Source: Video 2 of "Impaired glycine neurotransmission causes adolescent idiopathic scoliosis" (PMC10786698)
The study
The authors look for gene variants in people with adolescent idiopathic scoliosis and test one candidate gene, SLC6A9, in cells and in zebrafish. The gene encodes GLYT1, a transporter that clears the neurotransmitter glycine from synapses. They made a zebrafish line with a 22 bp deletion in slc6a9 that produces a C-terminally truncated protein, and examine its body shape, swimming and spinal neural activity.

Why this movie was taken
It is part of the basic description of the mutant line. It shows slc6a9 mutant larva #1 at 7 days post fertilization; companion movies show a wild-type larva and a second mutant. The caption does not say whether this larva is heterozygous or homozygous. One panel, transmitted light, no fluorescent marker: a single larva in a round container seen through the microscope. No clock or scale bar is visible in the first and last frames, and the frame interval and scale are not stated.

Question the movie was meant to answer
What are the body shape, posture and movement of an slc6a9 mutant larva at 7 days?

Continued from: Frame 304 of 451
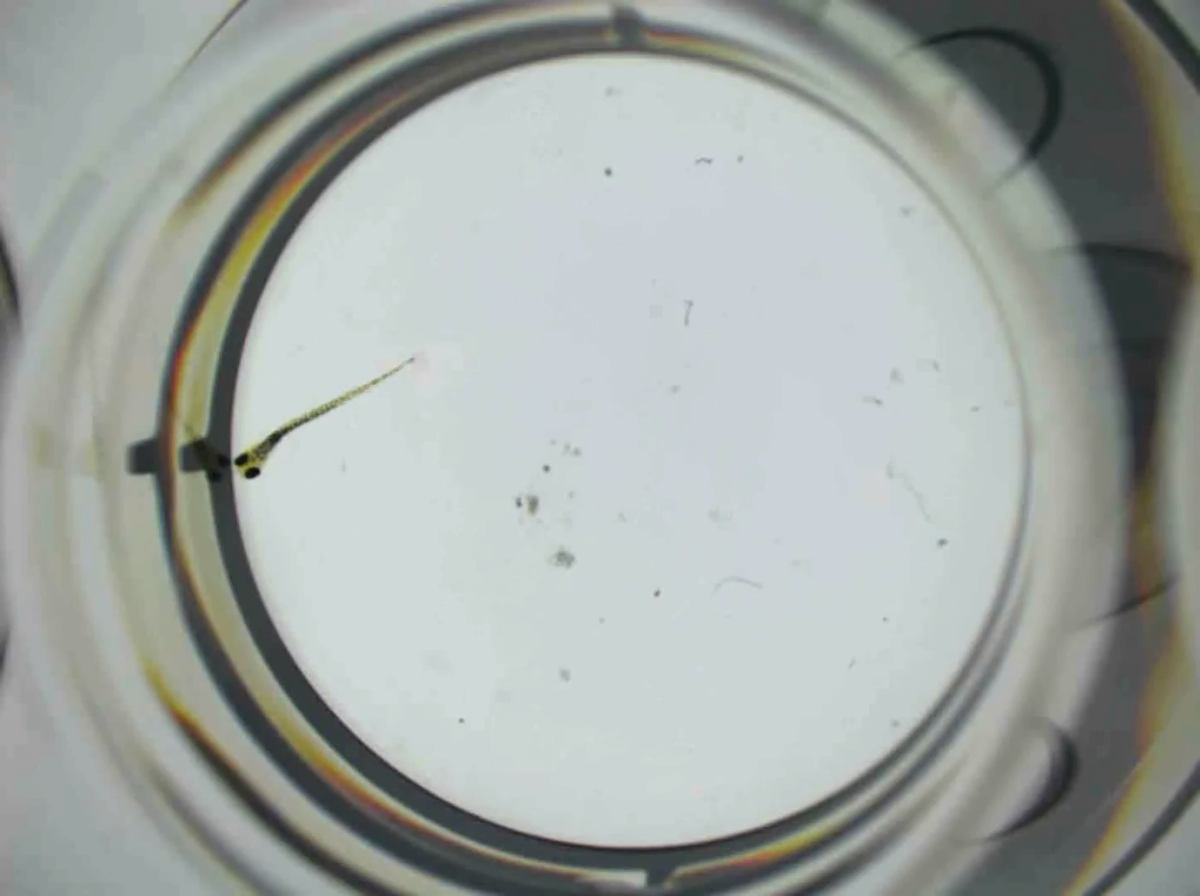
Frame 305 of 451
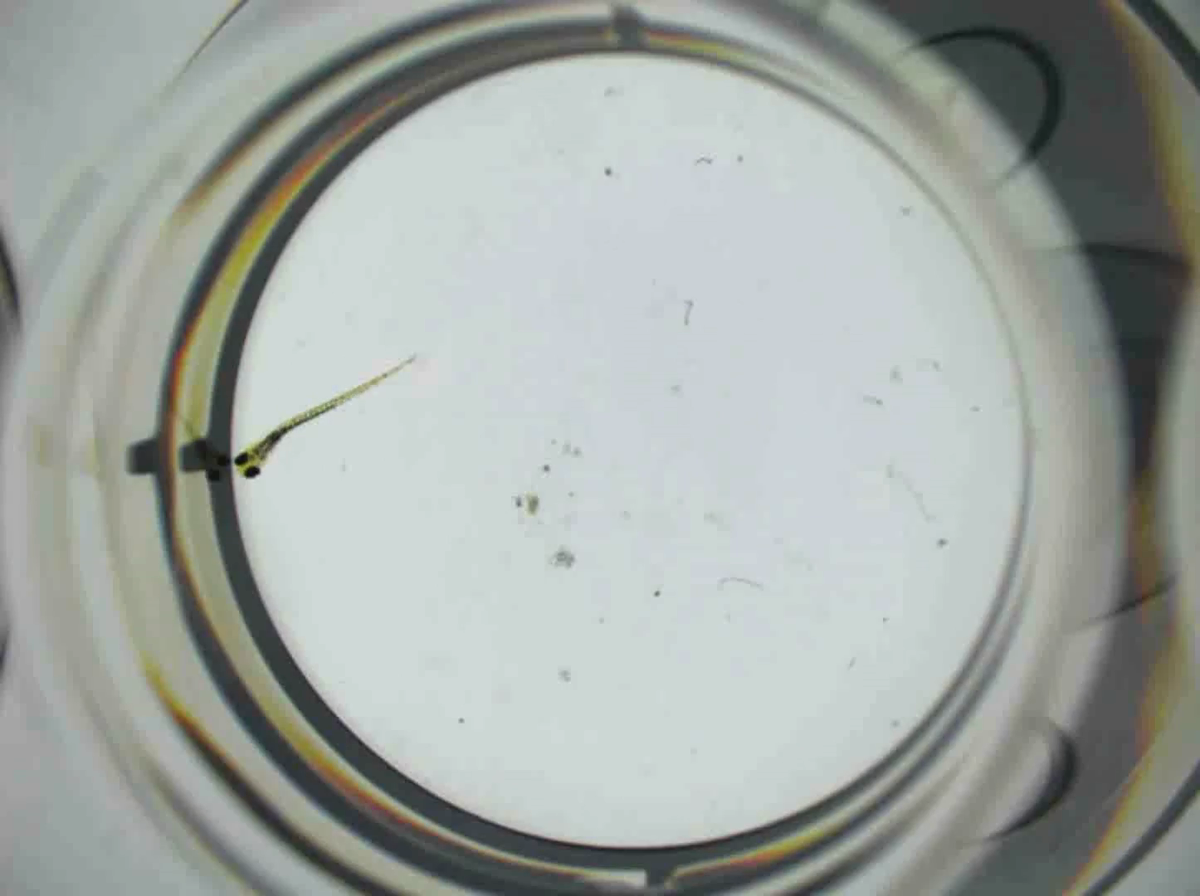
The larva holds its shallower bend without visible change. Its eyes and snout stay against the wall, an angle of about 18° remains behind the head, and the tail lies straight to its tip without blur, so rhythmic swimming drive to the axial muscle is not evident in this step. The bout described last time has paused or ended, and the body does not spring back at once into its deeper bend. That fits a new balance of muscle tone or a new body tilt better than a passing stroke, though one frame step is too short to exclude slow elastic return.

The pigment rows look crisper and again somewhat one-sided, but the background texture resets at the same moment and the trunk stays narrow, so this is compression rather than the larva rolling over again. The reduced angle still argues against a large fixed lateral curve. This rest does not test glycine clearance.

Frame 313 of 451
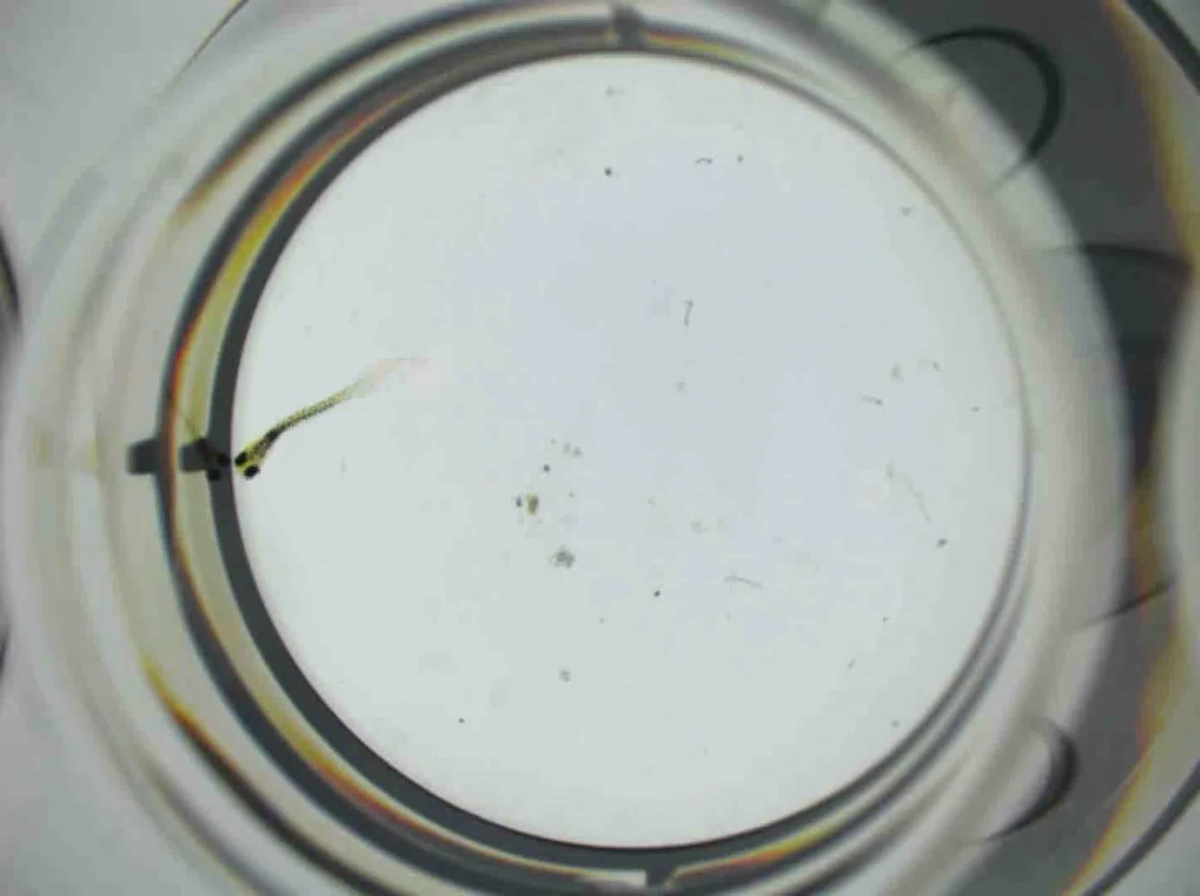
The larva beats its tail again after short pauses, so its spinal circuit is switching repeatedly between rest and brief axial drive. Early in the interval the tail end smears for one frame and leaves the pose almost unchanged. The tail is then sharp for several frames, until the last step, when the caudal half smears into a faint fan while the eyes, snout and front trunk stay nearly in place. As in the earlier beats, bending is concentrated in the tail, which resembles the slow swims of wild-type larvae more than an escape with a large bend of the whole body. No trigger is visible, so the beats are probably spontaneous, although contact with the wall could contribute.

The bend behind the head stays at about 20° between beats, so the weaker beat did not straighten the body. The blur shows speed and not the order of left and right strokes, so glycinergic alternation remains unresolved.

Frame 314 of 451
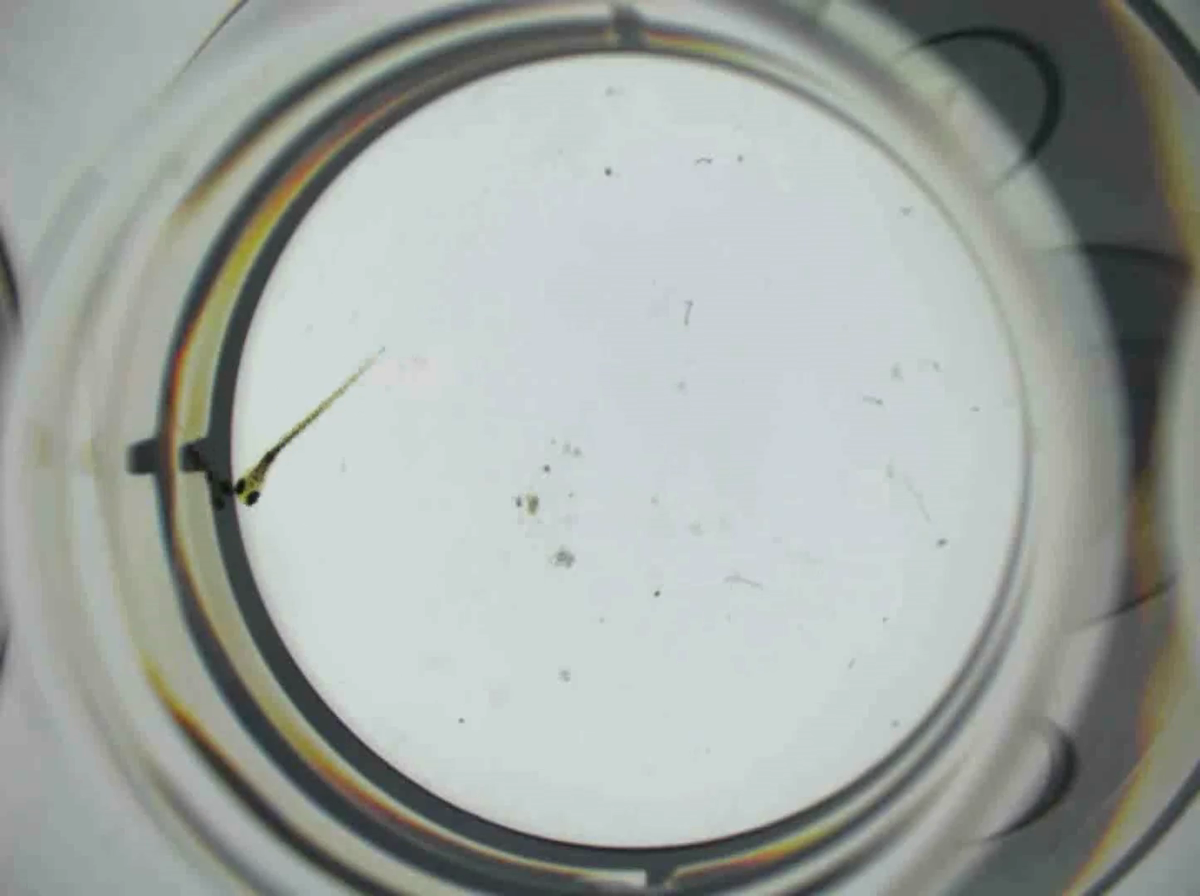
The larva's tail beating now produces real thrust. Within one frame step, its head slides along the wall by roughly an eighth of its body length, in a direction the wall would leave open to a fish pushing head-first against it. Trunk and tail follow and swing toward the line of the head by about 14° against 8° for the head, leaving an angle of about 15° behind it. The axial muscle can therefore move this animal, which supports the earlier reading that the wall, rather than weak drive alone, held it in place during the earlier beats.

The tail, smeared just before, is now sharp and nearly straight to its tip. The bout may have ended within the step, as after the earlier one-frame beats, or the frame may have caught a reversal between strokes. The body straightens as well as pivots, and straightening during active swimming again argues against a large fixed lateral curve. The order of left and right strokes was not captured, so glycinergic alternation remains unresolved.

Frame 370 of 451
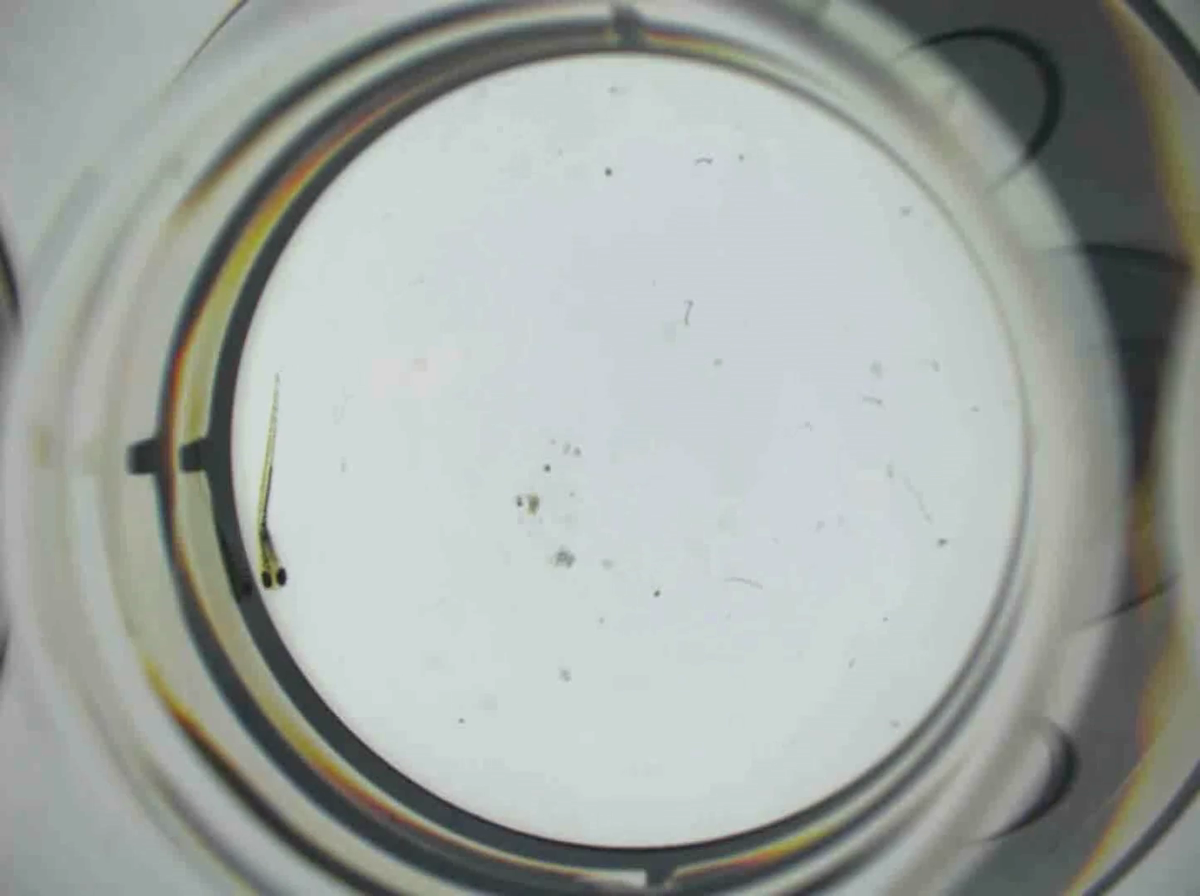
The larva swims from facing the wall to lying alongside it in a run of separate tail beats, advancing about two fifths of its body length. The caudal tail smears in single frames early in the interval, each time with a quick forward jump of the head, and rests sharp for a few frames between. After the run the larva pauses, beats once more, and then goes on in small one-frame steps with still frames between and no visible blur. Slow swims with tail beats too shallow or brief to catch, or pectoral fin strokes, probably drive these steps; specks in the water drift smoothly instead, so drift does not explain them.

During the strongest beats the body becomes nearly straight, about 6° behind the head, with a narrow trunk and its pigment in the midline. Once beating stops the bend returns to about 20° on the same side while the trunk broadens and a dark stripe shifts to one edge. Swimming therefore straightens and probably rights the animal, and rest lets it bend and tilt again. That rules out a rigid lateral curve and fits resting muscle tone, flexible curvature or body roll. Left-right alternation remains unresolved.

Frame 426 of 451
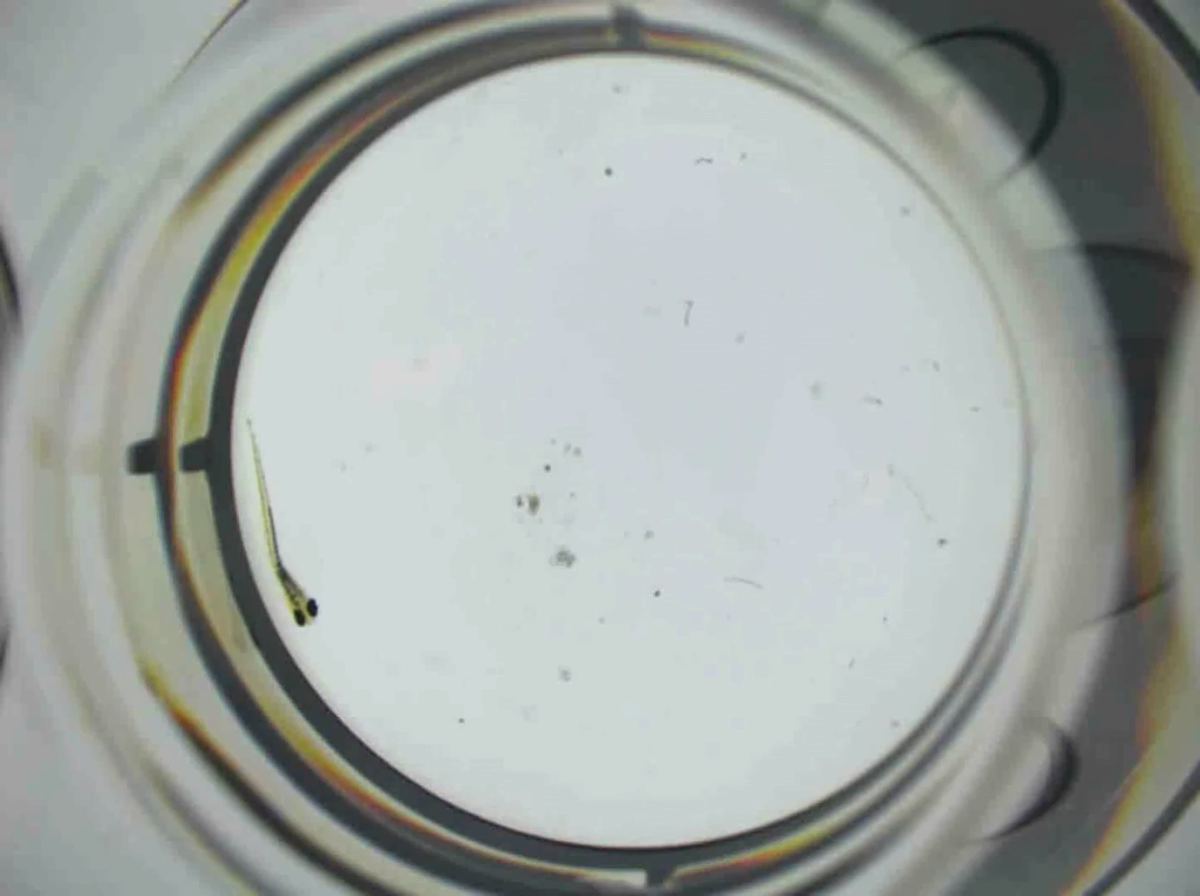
The larva advances along the wall in a series of small, separate steps and slowly turns its whole body with the wall's curve. The head gains a fifth to a quarter of a body length in about nine steps. Each is over within a frame or two and covers only about 2% to 3% of body length, with several still frames between them. The tail is sharp and nearly straight in every frame. This start-stop rhythm resembles weak swimming bouts rather than coasting or drift, and specks in the open water move smoothly instead. In wild-type larvae, slow swims combine shallow tail beats with alternating pectoral fin strokes [PMC3281131]; either could act here below the resolution of the movie.

Head and trunk turn by similar amounts, nearly 20° and 17°, so the turn is mostly yaw of the body as a unit. The bend behind the head keeps its side and deepens slightly, to about 23° to 25°. It points the head the way the wall curves, so steering could explain it, but its persistence away from head-on contact also fits uneven axial muscle tone, a mild flexible curvature or body roll. Glycinergic alternation remains untested.

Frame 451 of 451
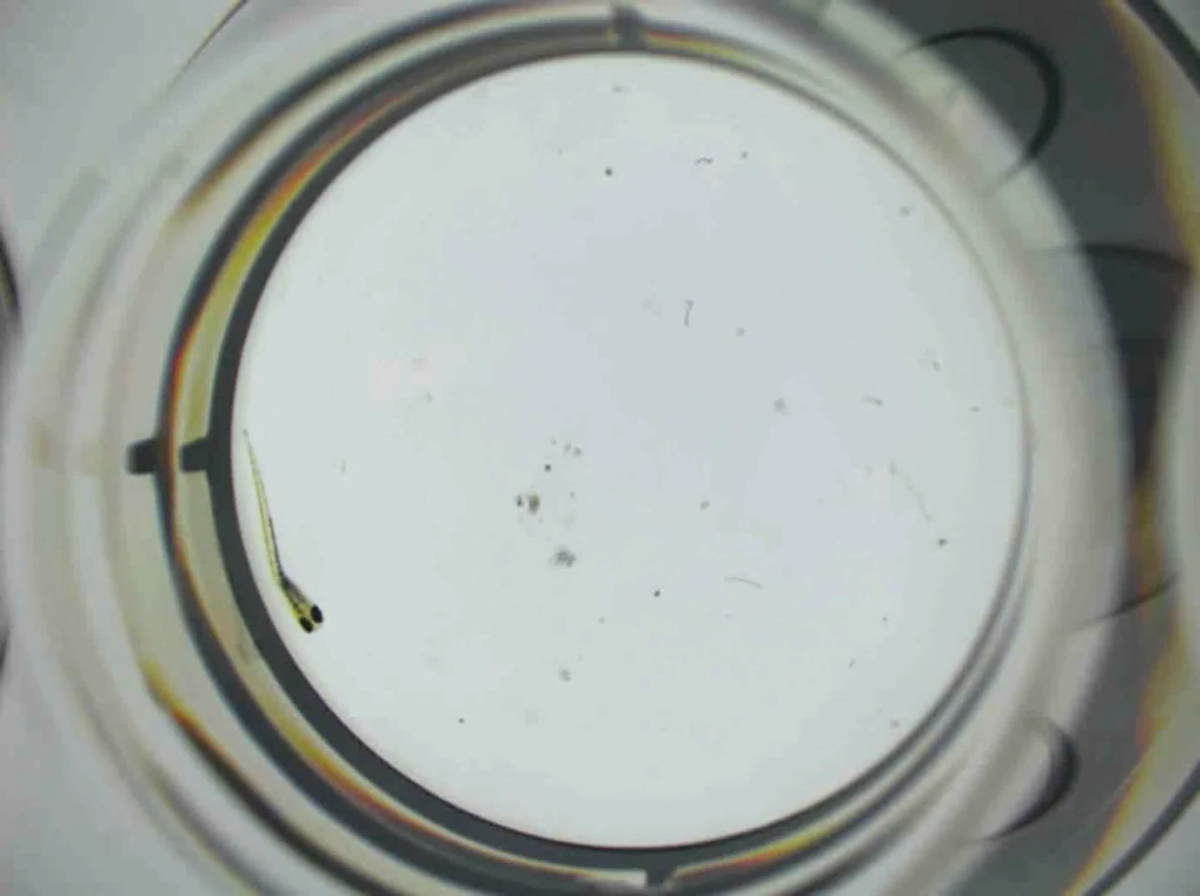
The larva's advance along the wall dwindles. It makes two small steps early in the interval, pauses, makes one more slight step near the end, and is still in the last few frames. The head gains only about a twenty-fifth of body length and turns slightly with the wall, with the tail following, sharp and nearly straight. Specks in the open water keep drifting smoothly throughout, so these steps are the animal's own, probably weak tail or pectoral fin strokes that are not resolved. The final stillness is no longer than the gaps between earlier steps, so it may be only another pause.

The bend behind the head keeps its side and depth, about 25°, through steps and pauses alike, so active steering explains it less well. Sustained uneven axial muscle tone, a mild flexible curvature or a tilted body remain, but the near-straight body during the strongest swimming rules out a rigid curve. This mutant can start, stop and propel itself; whether glycinergic left-right alternation is altered remains unresolved.

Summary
A zebrafish larva swims when spinal motor neurons drive segmental axial muscle. In zebrafish generally, crossed glycinergic inhibition makes left and right alternate, and GLYT1 limits that inhibition by clearing glycine. This mutant's circuit produces brief swimming bouts. Times are frame numbers, because no interval is given.

The larva begins bent behind the head, facing the wall (frame 5). Its caudal tail beats in single-frame bursts at 15 and 20, in clusters from 93 to 124 and 157 to 169 that pivot it about its snout, and, after its longest quiet period, repeatedly from 301 to 323, with one more beat at 338. The later beats carry it along the wall (314 to 326). It then advances in small separate steps, without visible tail blur, until 445.

The bend stays on one side throughout, about 23° to 30° during most rests. It shrinks to about 17° after the beats at 301 and 302 and to about 6° at 324 to 327, then returns. GLYT1's role in any of this is inferred.

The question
The movie answers this largely. Body shape: slender and tapering, without gross shortening or coiling. Posture: a bend behind the head, typically 25°, that nearly vanishes during strong swimming, so it is not a rigid curve. In the companion movies the second mutant also rests bent, typically 22° but to the opposite side of the image, while the wild-type larva is nearly straight, about 3°, in most frames that can be measured.

Movement: weak and sparse. The wild-type larva circles the container, moving about a tenth of a body length or more in roughly a third of frame steps; this mutant does so once (314), and mutant 2 intermittently between long pauses. Earlier work found normal but less frequent bouts in another glyt1 mutant [PMC7862283]; here most bouts also gain little ground, partly perhaps because of the wall. With one wild-type larva, no stated time scale and unknown genotype dose, this is a contrast and not proof, and left-right alternation is unresolved.

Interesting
First, the bend keeps its side within each mutant but differs between the two. It could mean asymmetric motor tone that settles on either side, or early flexible curvature. I am confident of its persistence, but not of its cause. Imaging before and after neuromuscular block, then staining the skeleton, would separate these; siblings would show whether the side is random.

Second, the trunk narrows with its pigment in the midline as the larva swims and straightens (303, 324), and broadens with a dark stripe along one edge at rest (290, 451). The larva probably rolls at rest and rights itself by swimming, so some of the bend may be dorsoventral. Poor balance or swim bladder inflation could cause this. My confidence is moderate. Simultaneous side views and tilt-response tests would help.

Third, the larva advances in separate small steps without visible tail blur (345 to 445), while specks in the water drift smoothly. These are probably very weak bouts of tail or pectoral fins. High-speed close-ups would show which, and would resolve stroke order.

